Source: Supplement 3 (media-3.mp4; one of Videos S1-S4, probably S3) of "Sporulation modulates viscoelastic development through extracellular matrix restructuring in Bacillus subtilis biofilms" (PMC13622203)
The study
The authors ask whether sporulation affects the viscoelastic properties of Bacillus subtilis biofilms, comparing wild type, a spore knockout and two matrix knockouts, mainly by rheometry.

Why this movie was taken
It is a qualitative mechanical test made before the rheometry. A biofilm on MSgg agar is pushed by hand with the bottom of a microcentrifuge tube under a stereo microscope. The label ΔPs marks the spore knockout: deletion of the spo0A promoter Ps, giving a strain that forms biofilms without mature spores. Such videos were made at 24 and 72 hours of growth; which age this is cannot be told from the label. Single greyscale panel; in the paper's stereo images, brightness differences are read as differences in reflectivity. The printed clock runs 00:00:00 to 00:02:57, probably hours:minutes:seconds, about one frame per second; the format is not stated. Scale bar 1 mm.

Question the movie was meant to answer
How does a biofilm of this strain respond when part of it is displaced, during and after contact?

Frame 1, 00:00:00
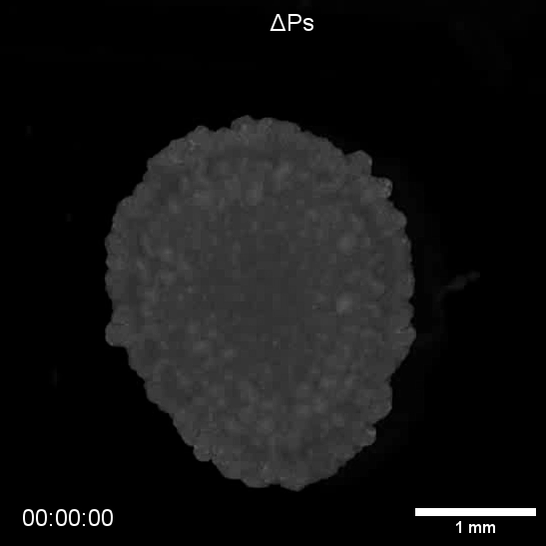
This biofilm is a sheet of *Bacillus subtilis* cells held together by a matrix they secrete, and it is still undisturbed: the colony, about 2.5 by 3 mm, is continuous, with no tool in view and no tear or fold from contact. From other work, exopolysaccharide and TasA protein fibres bind the cells, and a water-repellent BslA coat covers the surface. Some strains also secrete poly-γ-glutamate, which draws water in and swells the colony, while exopolysaccharide turns it into an elastic film (PMC12934947). Moderate levels of phosphorylated Spo0A switch matrix genes on, through SinI relieving SinR repression, while sporulation needs higher levels (PMC8749435). The Ps promoter normally drives that later rise in spo0A, so its deletion should leave cells that build matrix but form no mature spores.

The lobed margin probably reflects uneven outward growth of neighbouring cell groups. The mottled belt around a smoother centre suggests local differences in thickness or surface relief, though reflectivity alone cannot separate these, nor can it show cell types or reveal the colony's age.

The push will test how the matrix-bound cells carry load without spores. An elastic network should transmit the force and spring back, a viscous one should flow and stay deformed, and a weak one should tear. Adhesion to the agar will also matter, since the colony could slide as a whole.

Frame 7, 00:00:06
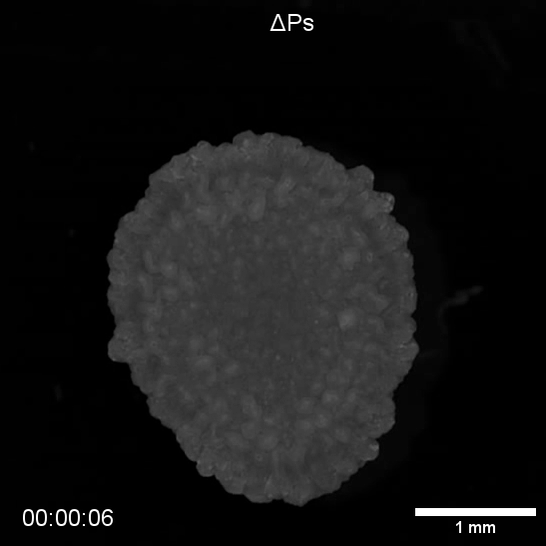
The biofilm is still mechanically undisturbed: for five seconds it holds still, and by the sixth the whole colony has moved about 0.13 mm with its lobes and interior pattern intact. Marks on the surrounding agar moved by the same amount, so the plate shifted under the microscope, probably nudged as the experimenter brought the tube in. The biofilm did not slide over its substrate. It rode with the agar, as an attached sheet would, but so gentle a movement hardly tests adhesion or stiffness.

The belt inside the margin now resolves into short, rounded ridges and bumps around a flatter centre, detail that compression had blurred at the start. This favours real surface relief over simple patchiness. In other *B. subtilis* biofilms, such relief forms when growing cells bound by matrix are confined and buckle, so these spore-deficient cells are probably building a cohesive matrix. Growth cannot reshape the colony noticeably in six seconds.

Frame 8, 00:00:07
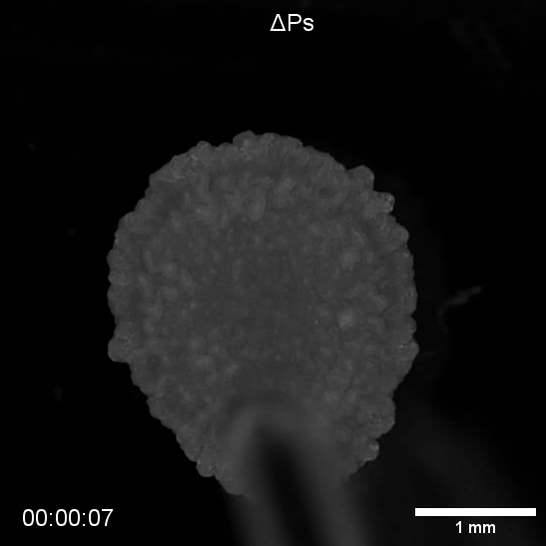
The biofilm carries no visible load yet. The tube tip has come in over one end of the colony, reaching about 0.8 mm inward from the margin, but the lobes on either side of it, the ridges ahead of it and the far margin all keep their positions from a second earlier. The tip is strongly blurred while the colony stays sharp, so it is probably still hovering above the surface. Light contact cannot be excluded, because the tip hides the cells beneath it. If it is touching, any strain stays under the tip, as it could in a soft sheet or one whose grip on the agar takes up the force locally.

The softer relief beside the tip is probably blur and shading from the tube, not flattened ridges. The matrix's elasticity, flow and adhesion therefore remain untested, and this intact, unmoved colony is the reference for the push.

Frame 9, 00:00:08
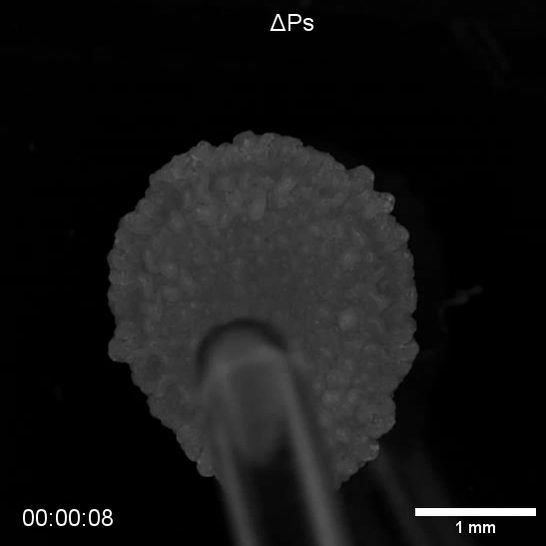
The biofilm still shows no displacement, although the tip has now moved over the flatter centre, about 1.4 mm in from the margin, and looks sharper, so it has probably come down close to the surface. A small spot about 0.3 mm from the tip, the prominent bump beyond it and the marginal lobes all hold their positions. A tip dragged through the sheet would probably have piled up, stretched or torn the matrix-bound cells along its path. None of this is visible, so it most likely travelled above them.

The dark crescent ahead of the tip could be its shadow or the rim of a shallow dent, which would mean contact has begun. If so, the strain is confined to cells within a few tenths of a millimetre, as with local compression of a soft sheet held by the agar.

The bumps uncovered beside the tube are intact, supporting the earlier reading that their softness was blur.

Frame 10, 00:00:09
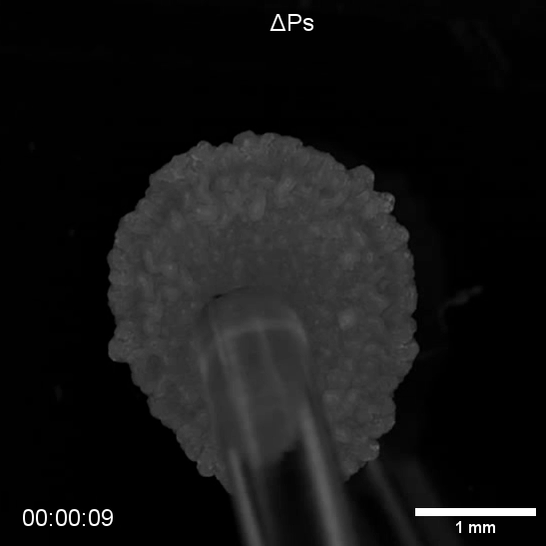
The biofilm is probably still unloaded, although the tip has come very close. The dark crescent has closed to a thin sliver at one corner as the tip advanced about 0.25 mm over the smoother centre and sharpened, as a shadow does when an object nears the surface beneath it. The crescent was therefore mostly shadow, and the dent I suggested earlier is now the weaker reading. The remaining sliver could be a last gap under the rounded tip or a small crease in the surface.

The small spot, now only about 0.1 mm from the tip's flank, the bump beyond it and the marginal lobes stay in place to within about 2 µm. A tip gripping the matrix during such an advance should have dragged the sheet, so it is most likely just above the surface or resting too lightly to hold it. Stretching, flow and tearing remain untested, so nothing yet tells us how the spore-free sheet carries load.

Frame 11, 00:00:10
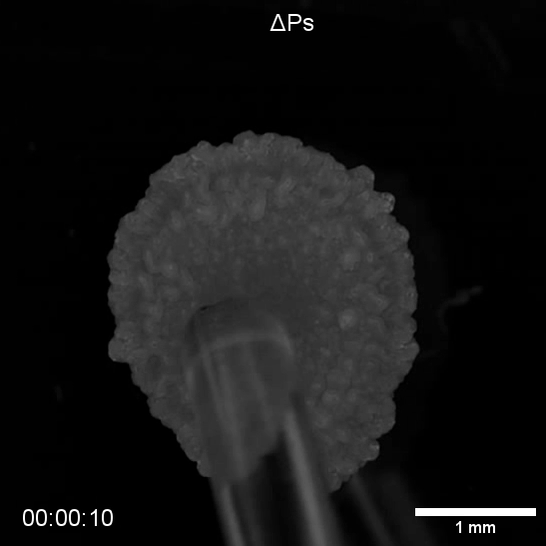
The biofilm again does not follow the tool. The tip shifted about 0.15 mm, sideways and slightly back toward the near margin, yet the small spot beside it, the bump beyond and the marginal lobes all stayed put to within about a micrometre. The strip of biofilm just uncovered along its flank and ahead of its end shows no groove, fold or tear.

The dark sliver moved with the tip's corner, so it is most likely a gap or shadow under the rounded tube, and the surface crease I offered as an alternative is now unlikely.

A tip gripping the matrix should have sheared nearby cells sideways, so it is either just above the surface or touching too lightly to hold. A water-repellent BslA coat could help it slip, but that is a guess. A shallow dent that recovered within a second cannot be excluded, so elasticity, flow and adhesion remain untested.

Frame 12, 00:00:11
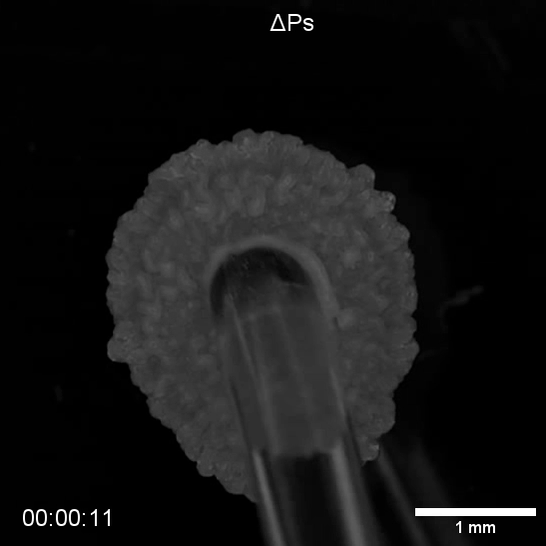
The biofilm is now carrying load, and the layer under the tip is probably already being stripped off. The tip has advanced about 0.5 mm and shifted sideways. Under its end, biofilm that was intact a second ago has given way to a dark, specked hollow, while the sheet seen through the tube farther back still looks normal. A smooth, brighter rim, roughly 0.1 mm wide, wraps the leading end and one flank, as expected if matrix-bound cells are squeezed or rolled up ahead of the tube. Light reflected by the tube wall and shadow under it could exaggerate both rim and hollow, so removal is not yet proven.

The rest of the sheet responds too. Cells just ahead of the tip have been pushed forward by up to about 0.04 mm, the margin ahead by about 0.014 mm and the lobes on the leading flank outward by about 0.01 mm, whereas lobes behind the tip have hardly moved. Force therefore passes through the matrix, or through the agar the cells grip, over about a millimetre, and fades with distance as in an elastic layer. Whether this strain recovers can be judged only when the load comes off.

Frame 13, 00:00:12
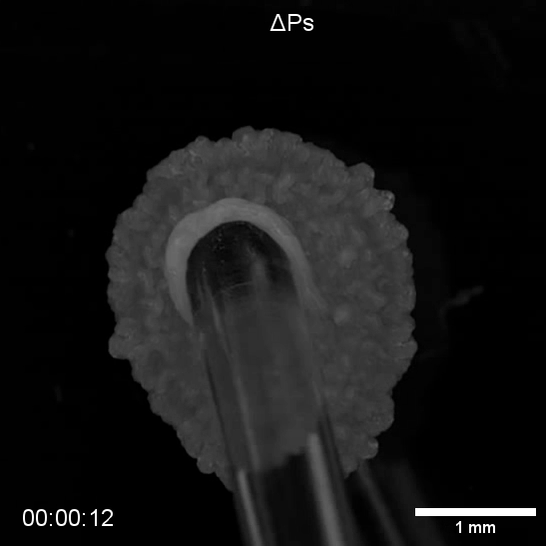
The biofilm is being scooped into a raised roll ahead of the tip, and the whole colony is now strained forward. As the tip moved about 0.3 mm forward and sideways, the smooth rim thickened to nearly 0.2 mm, mostly on the leading side. Beside the trailing flank it tapers into a tail that splays off the tube onto the sheet, which is harder to explain as a reflection on the plastic. The hollow beneath the tip is larger, darker and scattered with specks, so the layer there has probably been stripped from the agar, leaving some cells behind.

Most of the flank the tip just left is mottled again, with no clear groove. If the rim there was real, those cells recovered at least partly within a second, as an elastic network would.

Marginal lobes all round the colony, including those behind the tip, are now shifted along the push by about 0.02-0.035 mm, while distant marks hold to within about 0.01 mm. A small mark just outside the margin moves with the lobes. The sheet is therefore not simply sliding as a loose raft: its grip probably carries the load into the agar, which shears with it, though a mark lying on the thin edge of the biofilm would look the same.

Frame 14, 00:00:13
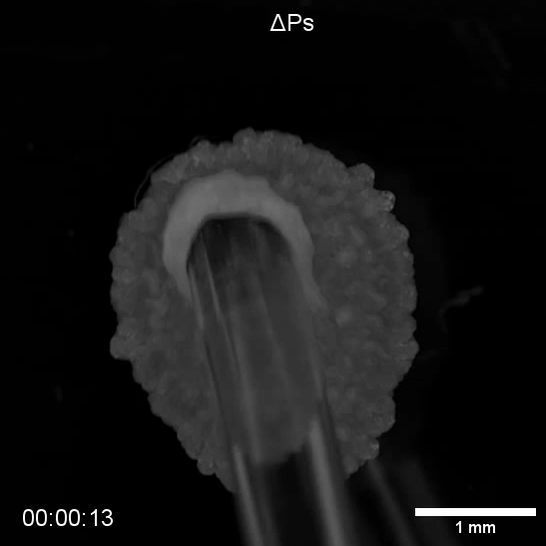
The biofilm is losing grip on the agar under the tip, and the rest of the sheet partly relaxes. The margin nearest the leading flank, which the push had carried outward by about 0.04 mm, has drawn back to its undisturbed outline and about 0.02 mm inside it, and the lobes elsewhere have mostly given up part of their forward shift. If the patch ahead of the tube has peeled away, it can no longer pass the full load to its surroundings. The slight extra inward pull suggests that the peeling sheet drags its neighbours, so matrix-bound cells without mature spores can carry tension.

The rim widened to about 0.35 mm although the tip advanced only about 0.05 mm. Its outer edge, now kinked, reaches over ridges that were visible a second ago. This could be cells bulging up, but it fits better with a detached flap folding back to show its smooth underside.

A faint strand now stands just beyond the margin, about 0.1 mm outside the undisturbed edge. It is therefore not the old outline, but probably a thin skirt of matrix or cells lifted into view.

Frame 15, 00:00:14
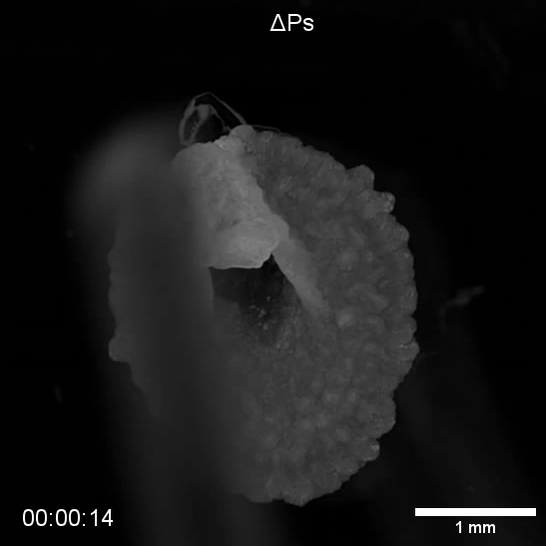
The biofilm has torn, and lifting the tube separates what recovers from what does not. The undamaged sheet springs back: lobes at the sides and behind the gap, strained forward by 0.01-0.03 mm a second ago, are within about 3 µm of their undisturbed places. That is elastic recovery, of the matrix, of the agar it grips, or of both.

Where the tip pressed, nothing returns. A dark patch, roughly 0.7 mm across, is scattered with specks and is not quite as dark as clean agar, so some cells or matrix were probably left behind, although the blurred tube nearby adds haze. This supports peeling and folding: most of the layer came off as a coherent flap with a smooth, thick lip, so these matrix-bound cells hold together better than they hold the agar.

The lip now reaches about 0.4 mm back over the gap. That could be partial elastic recoil, but slumping or drag from the withdrawing tube would do the same. The folded strip on the flank still in view has not reopened, and part of the margin beyond the flap bulges about 0.08 mm outward. Thin strands loop about 0.3 mm beyond it, again probably a skirt of matrix or cells pulled free.

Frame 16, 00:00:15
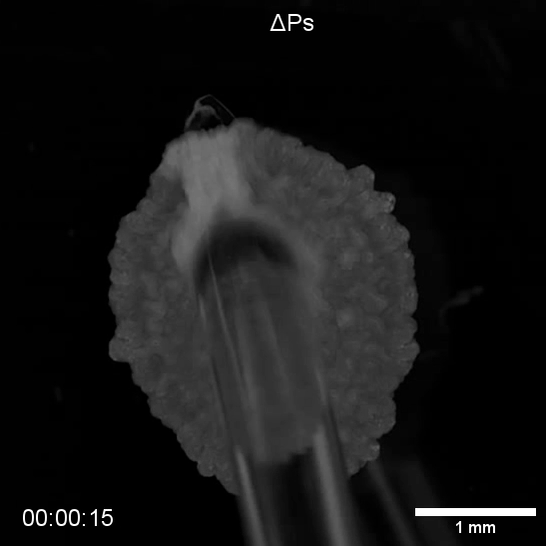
The torn flap has been displaced again, and it moves as one connected piece. The tube has returned over the gap, and the flap now runs about 0.7 mm from the margin to the tip, with fine lengthwise streaks and a narrowed waist. Its free lip has disappeared, either drawn out or hidden under the tube. The streaks suggest matrix-bound cells creased by tension along the flap, though motion blur could add to them and pushing toward the margin could also gather it.

The flap's edge has shifted sideways by up to about 0.2 mm, exposing ridged biofilm that it had covered. The folded layer has therefore not bonded permanently to the sheet beneath it.

The margin beyond the flap has been pushed farther out and now stands about 0.1-0.15 mm outside its undisturbed outline, while the loops beyond it have shortened. Here the edge of the biofilm itself is sliding over the agar or bunching. Distant lobes on both sides stay within about 0.01 mm of their resting places, less than under the first push, so either the tip is pressing lightly now or the detached flap passes on little load. Recovery of the gap cannot be judged while the tube covers it.

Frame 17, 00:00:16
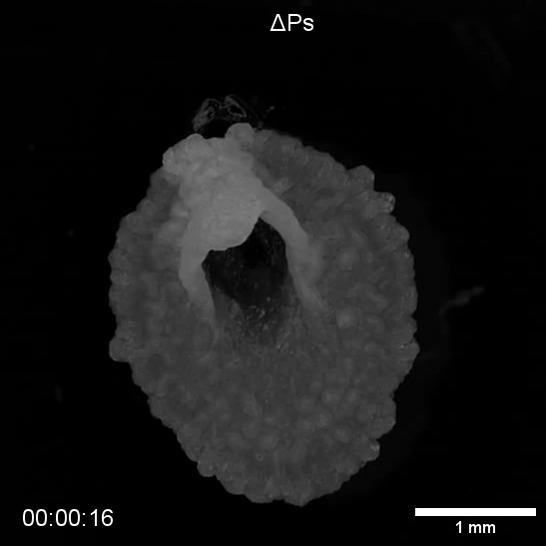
The released flap relaxes partway but does not close the wound. With the tube lifted, its free lip reappears as a thick, rounded tongue about 0.2-0.3 mm back over ground the tip had occupied, though it lies about 0.15 mm nearer the margin than before this second push. The waist has widened and the lengthwise streaks are gone, giving way to a lumpy surface. A gathered elastic network would unfold this way, although slumping, drag from the lifting tube and loss of motion blur could contribute.

The gap remains about 0.7 mm wide and 1 mm long. Rolled strips on both flanks still join the flap to the sheet, so cohesion outlasts adhesion there. Only a small patch beside the lip is as dark as clean agar. Most of the floor keeps a faint, specked coating that grades into mottled biofilm at the rear, suggesting that some cells stayed on the agar and the layer also failed within itself.

The margin beyond the flap has drawn back by roughly 0.02-0.1 mm, but it still bulges up to about 0.1 mm beyond its undisturbed outline, so part of that displacement is lasting. The loops beyond it have crumpled, perhaps a loosened film of matrix. Distant lobes stay within about 0.01 mm of their undisturbed places.

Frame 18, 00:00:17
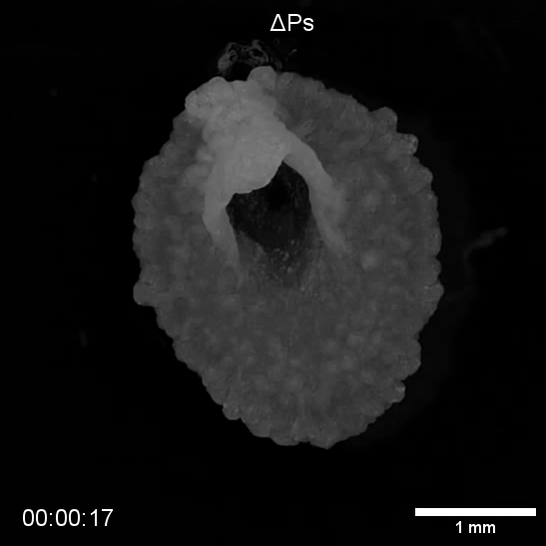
The torn biofilm now holds its new shape without load. The whole colony has moved about 0.5 mm, but marks on the agar moved with it by the same amount, so the plate was shifted and the sheet did not slide. Relative to the colony, the flap's lip, the rolled strips on both flanks, the gap and the crumpled loops beyond the margin stay in place to within about 0.02-0.03 mm.

Any elastic recoil of the matrix-bound cells was therefore largely over by the previous second, or whatever remains is too slow to see in one. Continuing quick slumping, which I offered as one reason for the lip's retreat, now looks less likely, though slow flow remains possible.

The folded layer probably stays down because the matrix deformed permanently or because surface moisture and contact with the sheet beneath hold it. Its failure to reopen so far points to lasting damage, with cohesion preserved in the flap.

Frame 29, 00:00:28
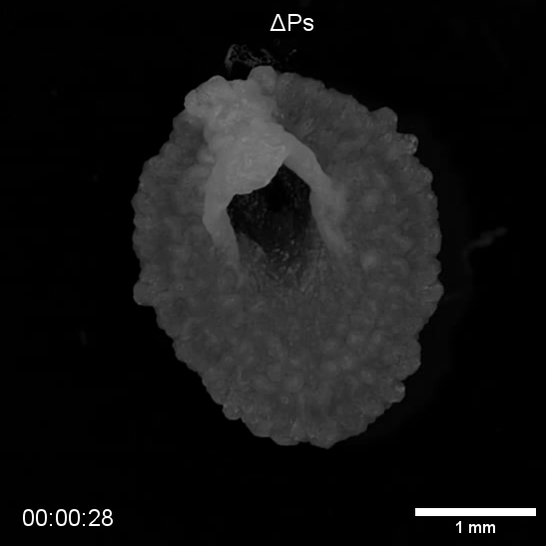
The torn biofilm keeps its new shape through eleven seconds without the tool, so the displacement behaves as lasting damage on this timescale. The rolled flank strips and the corners of the gap all stay within about 0.02-0.03 mm, and the gap neither closes nor fills. The flap's free lip settles toward the gap by at most about 0.01 mm, mostly in the first several seconds. This weakens the slow flow I left open: the folded cells barely slump, yet they do not spring back. Any stored elastic strain may have relaxed, or be held in by moist contact between the folded layers; these frames cannot separate the two.

The loops beyond the margin change more, shrinking gradually by roughly 0.05 mm and becoming more angular while the adjacent lobes stay still. That fits a thin, wet film of matrix or fluid draining, drying or settling onto the agar, rather than recoil of the main sheet. The finer bumps on the flap are mostly recovered image detail, not new wrinkling.

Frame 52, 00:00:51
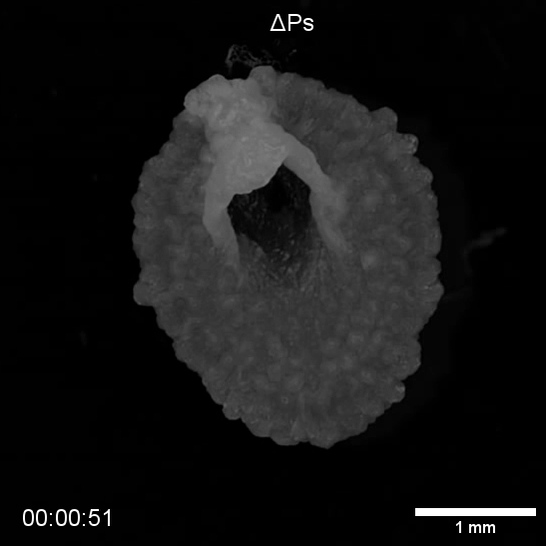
The torn biofilm does not visibly change over another 23 seconds. The flap's lip, the rolled flank strips, the corners of the gap and the specks on its floor all hold to within about 0.02 mm, so the damage has now persisted unloaded for more than half a minute. Any creep or delayed elastic return must be slower than about 1 µm per second. The folded cells could be a soft solid that yielded under the tube and now keeps its shape, or a layer too viscous to slump visibly in this time.

This is only a weak test of stiffness. Related *B. subtilis* colonies can be about a tenth of a millimetre thick (PMC12934947), and a layer like that weighs on itself with only about a pascal; moist contact may also pin the folds.

The loops beyond the margin have nearly stopped shrinking too, which fits a thin film that has finished settling or draining; continued drying would probably have kept changing them. Growth or cell migration could not refill the gap this quickly.

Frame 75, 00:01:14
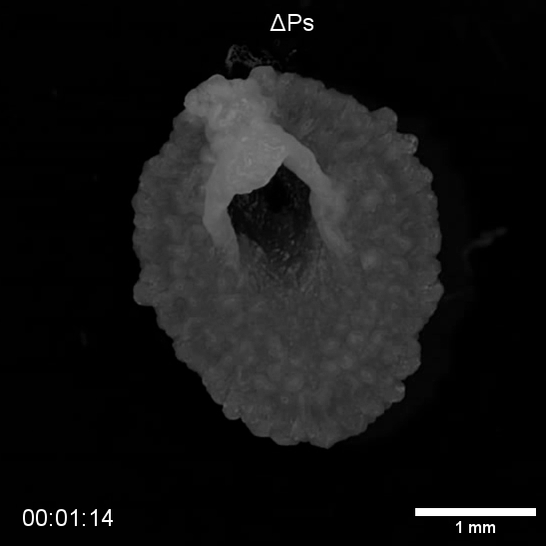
The torn biofilm again shows no visible change. The flap's lip, the rolled flank strips, the specks left in the gap and the loops beyond the margin all hold within about 0.02 mm, nearly a minute after the tube lifted. Averaged over that time, any remaining recoil or creep at these edges is below roughly 0.4 µm per second. The torn edges are not curling or pulling apart either, so the surrounding sheet probably holds little tension that its grip on the agar cannot balance.

Under about a pascal of its own weight, a layer more viscous than roughly several hundred pascal-seconds would look this still, so a true yield point is not shown. Nor does the open gap show that the matrix lacks elasticity, because tearing and peeling cut the connections that could have pulled it closed. The lasting damage is best explained by that fracture and detachment, with moist contact or permanent deformation keeping the folds down.

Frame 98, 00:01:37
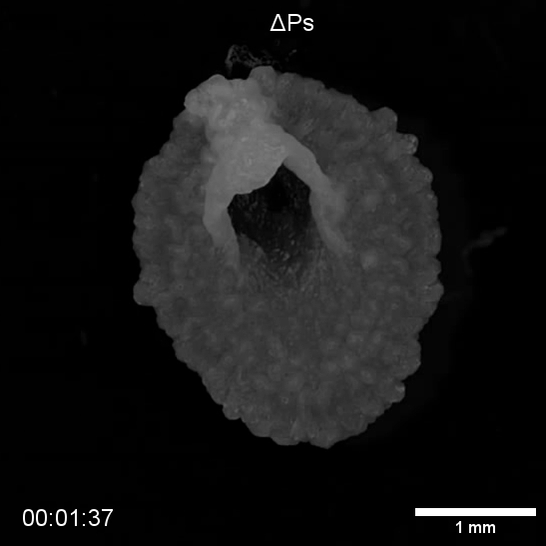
The torn biofilm again shows no visible change. The flap's lip, both rolled flank strips and the loops beyond the margin hold within about 0.02 mm, now roughly 80 seconds after the tube lifted. Any steady recoil or creep since then must average below about 0.25 µm per second. The clearest recovery therefore remains that of the undamaged sheet, which sprang back when the first push ended.

The specks on the gap floor also keep their positions and do not spread or merge. Whatever cells or matrix fragments stayed behind are therefore held on the agar, and no visible fluid is drawn in to carry them. The ragged rear edge, where the floor grades into intact biofilm, is not advancing either. Regrowth could not show on this timescale, since *B. subtilis* needs at least tens of minutes per division, so the stillness reports passive mechanics: torn and peeled connections have not re-formed, and the remaining sheet stays anchored around them.

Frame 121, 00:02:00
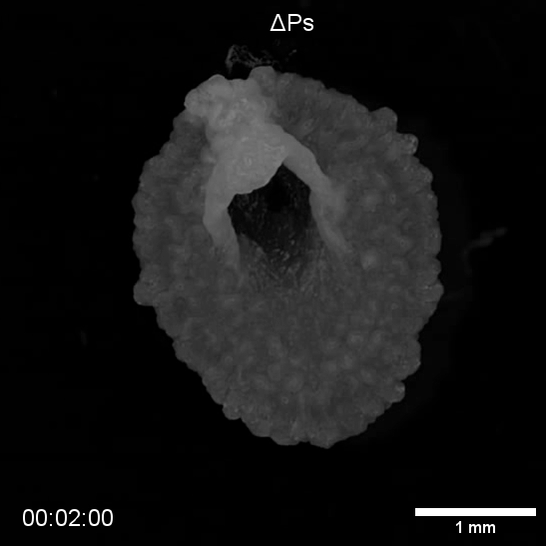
The torn biofilm shows no visible change over another 23 seconds. The flap's lip, the flank strips and the specks left in the gap hold within about 0.02 mm, roughly 105 seconds after the tube lifted, so any steady recoil or creep averages below about 0.2 µm per second.

The bumps in the sheet beside the gap also keep their shape, including the prominent one just beyond the end of a flank strip. If confinement alone still held this relief up, a nearby tear should have let it spread and flatten. The matrix-bound cells have therefore probably fixed their shape by growth or matrix rearrangement, or adhesion to the agar holds each patch in place. Fine streaks still fan from the rear of the gap into the intact layer. They are probably shear marks where the layer failed within itself, and the matrix has not smoothed them over.

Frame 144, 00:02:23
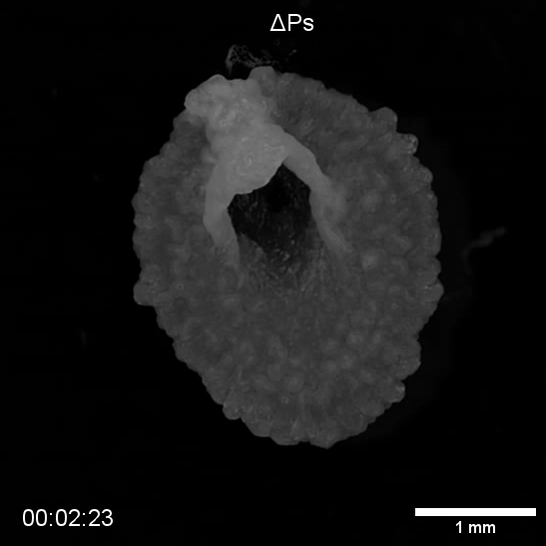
The torn biofilm again shows no visible change. The flap's lip, the rolled flank strips, the specks in the gap and the loops beyond the margin all hold within about 0.02 mm, a little over two minutes after the tube lifted. Any steady recoil or creep therefore averages below about 0.16 µm per second.

The folded flap also stays clearly more reflective than the sheet around it. A passing film of fluid, or drying of the newly exposed face, would probably have changed that contrast by now, so the difference more likely comes from the layer itself: doubled or bunched cells and matrix scattering more light, or a smooth underside facing up. Reflectivity alone cannot choose between these.

The stillness shows that these matrix-bound cells can keep a fold and an open tear without mature spores. Whether spores would alter the recovery needs the wild type under a comparable push.

